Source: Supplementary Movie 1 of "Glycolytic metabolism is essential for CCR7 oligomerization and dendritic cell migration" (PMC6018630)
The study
The authors activate mouse dendritic cells, immune cells that carry signals from tissues to lymph nodes, with strong or weak stimuli. They measure how the cells use glycolysis and mitochondrial respiration, and test what glucose metabolism does in cell behaviour.

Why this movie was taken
It is the glucose-free condition of the live-imaging experiments, which compare medium with and without 10 mM glucose. The cells appear to be bone marrow-derived dendritic cells from C57BL/6 mice, plated in chambered cover glass and kept without glucose for 4 h; no activating stimulus is mentioned for this movie. Supplementary Movie 2 shows the cells after glucose is added. Single grey panel, apparently transmitted light on a confocal microscope (20x objective); no fluorescent marker is described. The methods give one frame every 3 min for 2 h at 37 °C, which fits the 40 frames here. No clock or scale bar is visible.

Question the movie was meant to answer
How do dendritic cells move, and what shapes do they take, in medium without glucose?

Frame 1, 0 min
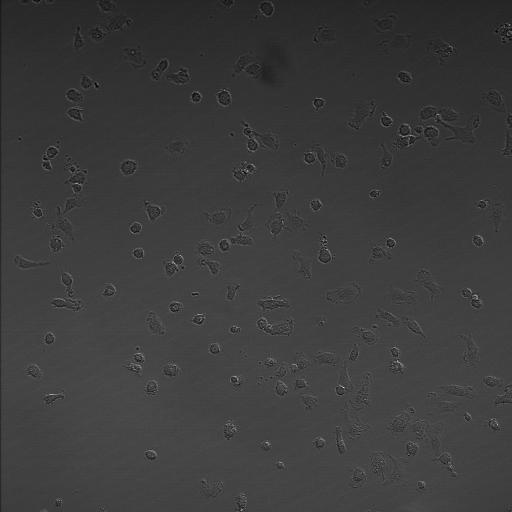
These are probably bone marrow-derived dendritic cells, sentinels that crawl by pushing actin-rich lamellipodia and dendrites forward, gripping the substrate with integrins, and pulling up the rear with myosin. All of this consumes ATP, which the cells can make quickly by glycolysis or more slowly in mitochondria from glutamine, fatty acids or stored glycogen. After about 4 h without glucose, the experiment asks whether those remaining fuels can support shape change and movement.

At the outset the population is mixed. Many cells are compact and round, with a sharp refractile rim that suggests weak spreading. Others lie thin and flat with granular cytoplasm, and some are elongated or drawn into tapered processes, so four hours of starvation has not abolished adhesion or polarity in every cell. Some of this variety is probably inherent, because GM-CSF marrow cultures, a common way to grow these cells, contain macrophage-like and less mature cells alongside dendritic cells. A few cells touch in small clusters, and several have knobbly surfaces with small bodies nearby, which could be ruffles, blebs or debris from dying cells. A single frame cannot separate stalled cells from crawling ones, nor show whether the round cells are starved, resting or simply loosely attached; the following frames must test that.

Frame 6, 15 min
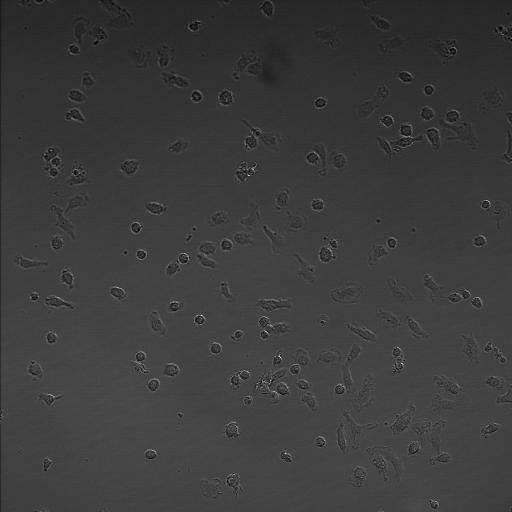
Starvation has not switched off the cells' shape-changing machinery: many spread cells remodel within 15 minutes, so actin turnover and contraction still have an ATP supply, probably from mitochondria burning non-glucose fuels or from stored glycogen. A three-cornered cell withdraws its corners and becomes a compact spindle between about 6 and 9 min, while a broad oval cell in the lower half narrows into a long body almost in place. Polarity does not guarantee travel, since the long spindle at the left edge stays stretched but hardly advances.

Many round cells hold position, which fits weak spreading or rest. Other small round cells turn up in new places between frames, perhaps crawling quickly, perhaps just drifting loosely. A highly ruffled cell or clump appears to cross open substrate from the lower edge and reach a small cell group by 15 min; its largest step is so fast that floating or rolling may contribute. Without the glucose movie, none of this shows whether movement is reduced.

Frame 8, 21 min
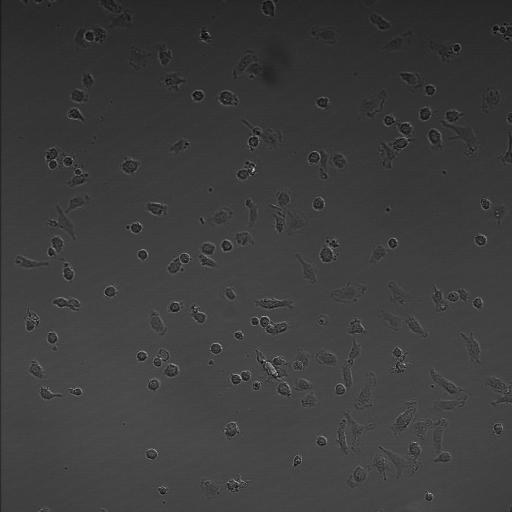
Shape change still runs in both directions, so these cells can both build protrusions and withdraw them without external glucose. In the central group, the highly ruffled cell gathers into a compact, refractile body by 18 min, then draws out into a thick spindle with a tapered process by 21 min. That favours an attached, living cell over a floating clump, although an overlapping neighbour could contribute.

A small cell just above this group sharpens into a spindle at 18 min and is oval again at 21 min, with little net travel. A longer spindle to its right shortens into a compact, ruffled cell, while a broad cell farther right elongates. Such reversals probably reflect actin-driven extension alternating with myosin contraction and weak adhesion, rather than settled front-rear polarity.

Many round cells barely move, but one near the group grows a knobbly protrusion on one side by 21 min. Roundness therefore need not mean energetic shutdown, though this could also be blebbing or an attached fragment.

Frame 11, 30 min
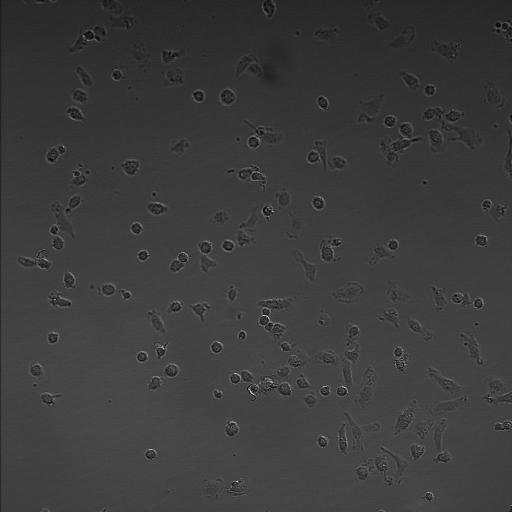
Membrane ruffling remains vigorous without glucose. The highly ruffled cell in the central group opens from a thick spindle into a frilled sheet by 24 min, thins at 27 min, and by 30 min is compact again beside a round neighbour, while another cell next to it throws up a curled fold. Such folds are probably Arp2/3-driven actin ruffles, which in immature dendritic cells can feed macropinocytosis, though no uptake is visible here. A small, knobbly cell up and left of this group elongates into a spindle, then becomes three-cornered, which favours active protrusion over terminal blebbing.

Several small, rounded cells now travel several cell diameters, from different parts of the field but on nearly parallel paths and in similar steps, while spread neighbours stay put. That shared direction tips the earlier uncertainty toward weakly attached cells carried by medium flow, although directed crawling remains possible. Fast displacement is therefore a poor measure of motility here; shape remodelling is firmer evidence of available ATP.

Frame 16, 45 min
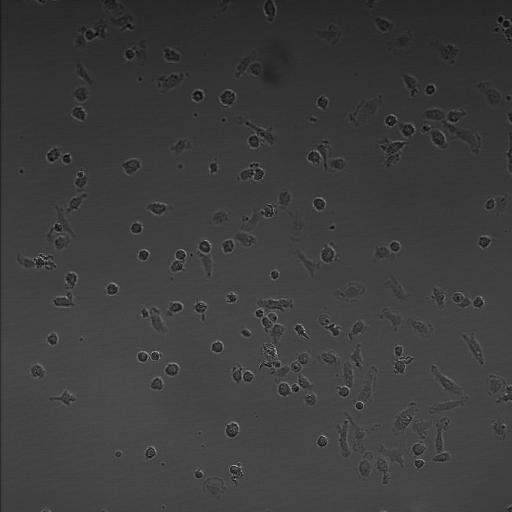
The cells still generate rapid protrusion and some real translocation without glucose. In the central group, the highly ruffled cell frills out at 33 min, gathers against its round neighbour at 36 min, throws out long curved veils by 42 min, and by 45 min has shifted about one to two cell diameters toward the upper small cluster. The neighbour stays in place, so the contact was transient and bulk flow alone is a poor explanation. The veils are probably thin actin sheets that find or lose grip on the substrate.

A process-bearing cell at the lower left, nearly stationary until 33 min, establishes a front and a rear: it takes in the process on its advancing side, spreads a ragged front by 39 min, leaves a single tail behind and advances about one body length by 45 min, as in slow adhesive crawling. The star-shaped spread cell at the left edge keeps its arms and its place. Beside it, a ruffled cell at the tip of the stationary spindle turns into a knobbly, granular ball, probably by blebbing. Elsewhere, shape and travel remain uncoupled: a small spindle above the central group stays elongated through 39 min, then rounds almost in place by 42 min. Most of the larger round cells remain stationary. Motile activity is thus markedly uneven, perhaps reflecting differences in maturity, adhesion or fuel reserves.

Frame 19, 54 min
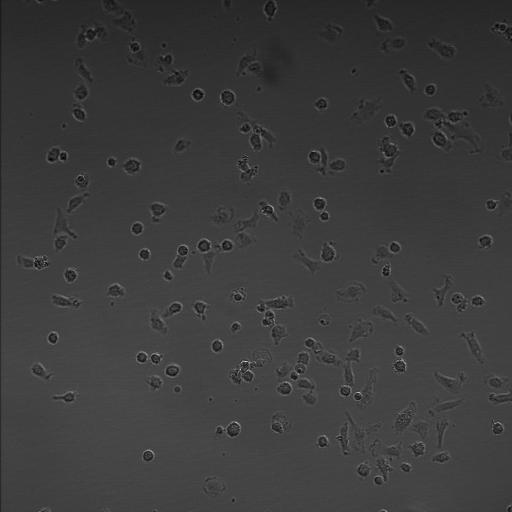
Some cells can crawl vigorously without external glucose, but they do not hold a course. The highly ruffled central cell reverses its earlier shift: it spreads into a broad frill at 48 min, stretches long veils toward a neighbouring pair at 51 min, and is gathered against that pair by 54 min. This sequence fits leading-edge extension and adhesion followed by contraction of the rear. The pale disc beside it could be a flat cell it has uncovered, or membrane still spread on the glass.

Another ruffled cell, near the lower edge, covers about four cell diameters in 9 min, passing through a slender form before spreading a thin sheet around its dense body. Its shape changes and uneven steps favour crawling, though flow may assist it. At the lower left, a round cell elongates and grows a tapered process with little travel, so at least some quiet round cells keep the capacity to polarise. Many others stay round and still.

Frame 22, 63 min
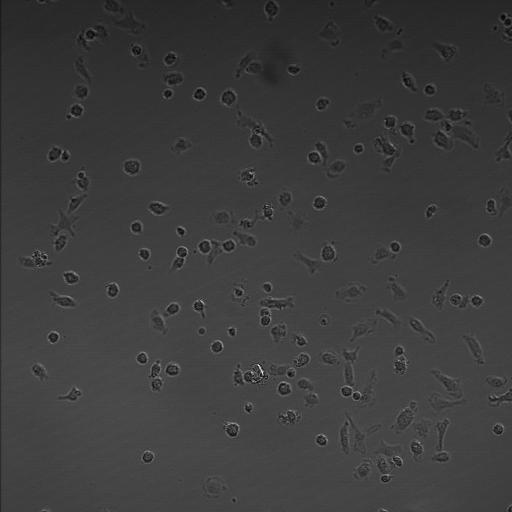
The starved cells keep remodelling at the membrane with little net travel. The highly ruffled central cell, gathered against its neighbours at 54 min, stretches along them through 60 min, then contracts beside its round neighbour under a sharply curled fold by 63 min. The pale disc beside it disappears as it extends there, which hints that the disc was its own spread membrane, though it may simply be covered. The ruffled cell near the lower edge stops its fast run: it pulls in its sheet by 57 min, re-spreads by 60 min and moves only about a body width, probably as actin extension and contraction alternate.

Meanwhile, small round cells from widely separated sites move several diameters on nearly parallel paths, one passing a static pair. This strengthens the case for passive drift, since a common attractant would be expected to draw spread cells too. Of two tapered lower-left cells, one adds a corner while the other shortens, so polarity stays labile.

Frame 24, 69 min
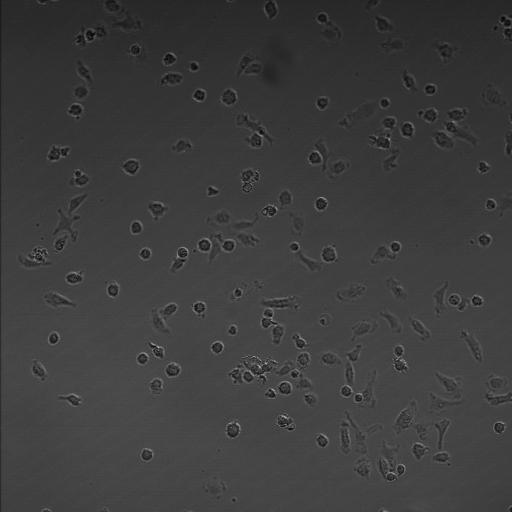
The starved cells can still unfold large membrane sheets within minutes. The highly ruffled central cell, folded tightly at 63 min, throws out long veils by 66 min and by 69 min spreads a wide frilled fringe around its round neighbour without travelling far, probably by branched actin pushing at many edges at once rather than along one axis.

Elsewhere, protrusion accompanies movement. At the lower left, a knobbly cell breaks contact with its rounded partner and shifts about a cell length while sharpening its far end. A small cell below the central group turns ragged and comes up to a round neighbour; its path lies close to the shared drift, so crawling and carriage cannot be separated here. A thin cell above that group draws out into a long spindle, again almost in place.

By contrast, at least five small cells, far apart, move in the same direction by similar steps. Some change outline on the way, so drifting does not mean inactive: weak adhesion, rather than energy failure, may explain their carriage.

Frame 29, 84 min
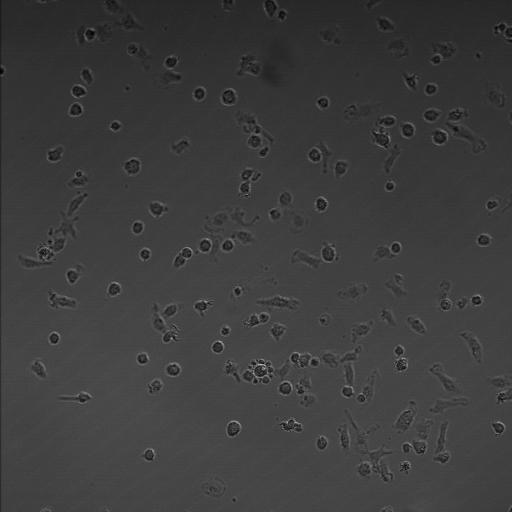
The highly ruffled central cell changes its mode of membrane activity: its veils withdraw by 72 to 75 min, its surface turns knobbly by 78 min, and by 84 min a compact body is ringed by rounded beads. This fits blebbing, in which myosin-driven pressure lifts membrane off the actin cortex. It may be reversible or the start of apoptosis, so the cell's earlier vigour may not mean lasting health; recovery of its sheets would argue against death. A lobed cell below it also breaks into rounded knobs, perhaps likewise.

Other cells remain motile. A small knobbly cell left of the centre crawls to a neighbouring pair by 78 min, then throws out curled folds at 84 min. At the lower left, a cell body edges forward while its thin tail stays anchored and lengthens, suggesting slow rear detachment. A quiet round cell left of the centre tapers, then fans out fine projections on one side. Thus roundness remains reversible in some starved cells.

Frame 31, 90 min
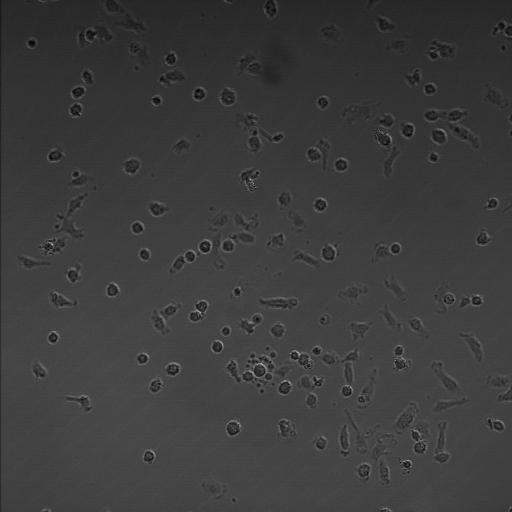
The highly ruffled central cell now appears to be breaking up: its beads crowd more thickly around a smooth, bright-rimmed round core at 87 min and lie scattered farther out, many seemingly separate, by 90 min. The core sits where the knobbly cell body was, and the long-standing round neighbour is still beside it as a separate, smaller body, so the core is most probably what remains of the cell itself. A cell that loses its ruffles, rounds up and sheds smooth membrane bodies fits apoptosis better than reversible blebbing, although the core has not itself broken apart. One dying cell cannot show that lack of glucose is the cause. The lobed cell below it recovers: its knobs open into a frilled outline by 87 min, then gather into one granular body, so knobbly surfaces alone do not predict death.

A small round cell above the centre leaves its companion and moves about two diameters against the shared drift, becoming ruffled, which is strong evidence of active crawling. By contrast, the folded cell left of the centre leaves its pair and stops against a round neighbour after one step that matches the drift, so flow may have helped, with contact or renewed adhesion arresting it.

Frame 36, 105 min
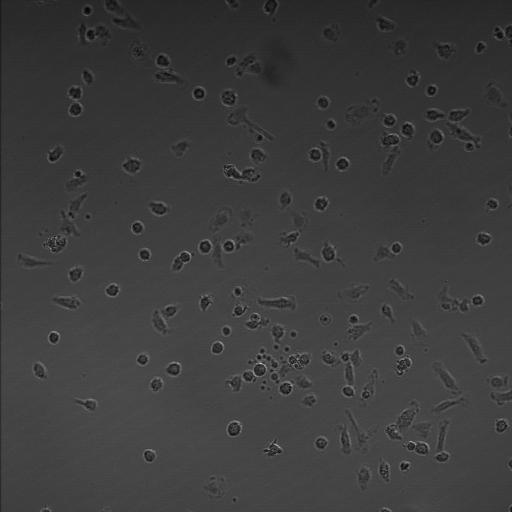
The central cell's break-up now looks irreversible. No veils return by 105 min; instead its smooth, round fragments separate and scatter several cell diameters outward, as apoptotic bodies would. The smooth round core stays in place without ruffling, still side by side with the smaller round neighbour, so it is probably the rounded remnant of the dying cell, which has shed much of its membrane without fully disintegrating. No uptake of fragments by nearby cells can be seen.

Around this death, other starved cells still protrude and contract. The pair left of the centre ruffles at 93 min and splits: one cell stays, while the other reaches a small cluster by 105 min. Near the lower edge, a ruffled cell draws its frill into a spiky body and shifts against the drift, so it is probably crawling. The tailed cell at the lower left shortens its rear process, supporting slow rear detachment. By contrast, a small round cell in the upper left travels about six diameters along the drift path, then slows beside a spread group, perhaps caught by adhesion.

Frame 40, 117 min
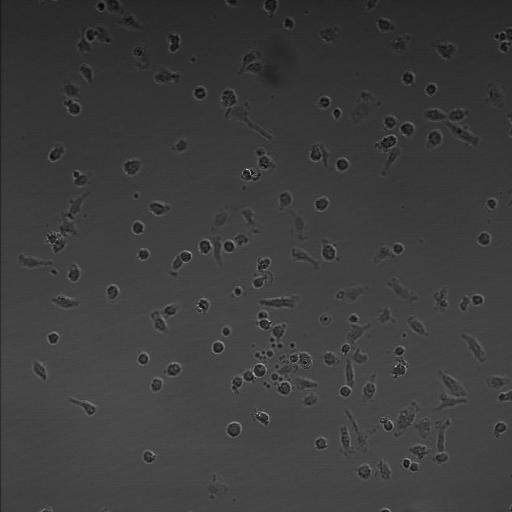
The starved cells still ruffle, contract and crawl at the last frame, about six hours after glucose removal if the 4 h pretreatment preceded imaging, so remaining fuels sustain motility in some of them. Above the fragment field, one cell leaves a small cluster and passes a stationary spindle, while a ruffled cell approaches from the opposite side; by 117 min they nearly touch. Opposed paths rule out shared flow as the sole cause. Near the lower edge, the spiky cell advances about two diameters, raising a thin process, spreading a sheet, then contracting into an oval.

At the lower left, the tail lengthens again while the body barely advances, which weakens my reading of steady rear detachment; the process may be extending and retracting. The apoptotic-looking fragments persist without visible clearance, and most round cells remain still. Starvation thus permits motility here, but whether it lowers it requires the glucose movie.

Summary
These cells, probably immature bone marrow-derived dendritic cells, move by extending actin-rich sheets, gripping the substrate and contracting, all at an ATP cost. Without external glucose they probably draw on mitochondrial fuels or stored glycogen. From 0 min the population was mixed: round, spread and elongated cells. Within 15 min, spread cells contracted and spindles formed, and such reversals continued to 117 min. A highly ruffled central cell unfolded veils and shifted back and forth between 30 and 69 min, became knobbly by 78 min, was ringed by beads at 84 min and by 105 min had shed scattered smooth fragments around a rounded remnant, probably through apoptosis. Other cells crawled: one above the centre moved against the shared drift by 90 min, and opposed movers approached each other by 117 min. At the lower left, a tailed cell crept two to three body widths between 33 and 105 min, while its tail lengthened and shortened, and then nearly stopped. Many round cells stayed still, and several small ones were probably carried by flow.

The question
Largely answered. Without glucose, most cells show little net travel. Many stay round and nearly fixed (0, 63 and 117 min), while flat cells and spindles remodel in place. A minority ruffle vigorously (30 to 69 min) or crawl, usually briefly and without holding direction (45 to 54, 90 and 105 to 117 min), though the tailed cell kept a slow, steady course. Shapes include spheres, spindles, stars, tailed cells and frilled sheets, and roundness is reversible in some cells (54 and 84 min). The gradual darkening of cell outlines is at least partly focus drift, so it does not show progressive rounding. In the companion movie of what appears to be the same field after glucose addition, far fewer cells are bright-rimmed spheres, more are spread or elongated, and the typical step between frames is two to three times larger. This supports reduced motility and more rounding without glucose, if both movies share the same frame interval; a medium-change control would still be needed to credit glucose alone. Frames 3 min apart also miss fast protrusion cycles.

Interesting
1. The most ruffled cell later fragmented (78 to 105 min). Intense membrane activity might exhaust limited ATP, or precede death for unrelated reasons. Fragmentation is fairly certain; the cause is a guess. A second ruffled cell, at the left edge, became a granular, knobbly ball by about 42 min and stayed so to 117 min. In the companion movie, beads around a smooth round core lie near its place from the first frame, so it probably fragmented too, before or around glucose addition. Annexin V, a caspase reporter and an ATP sensor, with and without glucose, would test the cause.

2. Cells under the same starvation differ persistently: some ruffle repeatedly, while many round neighbours stay still throughout. The difference is clear, but maturity, cell type, adhesion or fuel reserve could explain it. Imaging CD11c, MHC II and mitochondrial potential, then blocking glycogen use or respiration, could separate these.

3. Shape and travel are often uncoupled: spindles at the left edge and near the centre remain elongated with almost no displacement over 117 min. This is well supported, and could reflect strong adhesion or unstable front-rear polarity. Reporters for actin and paxillin, varied integrin ligand and a CCL19 gradient after maturation would distinguish the two.

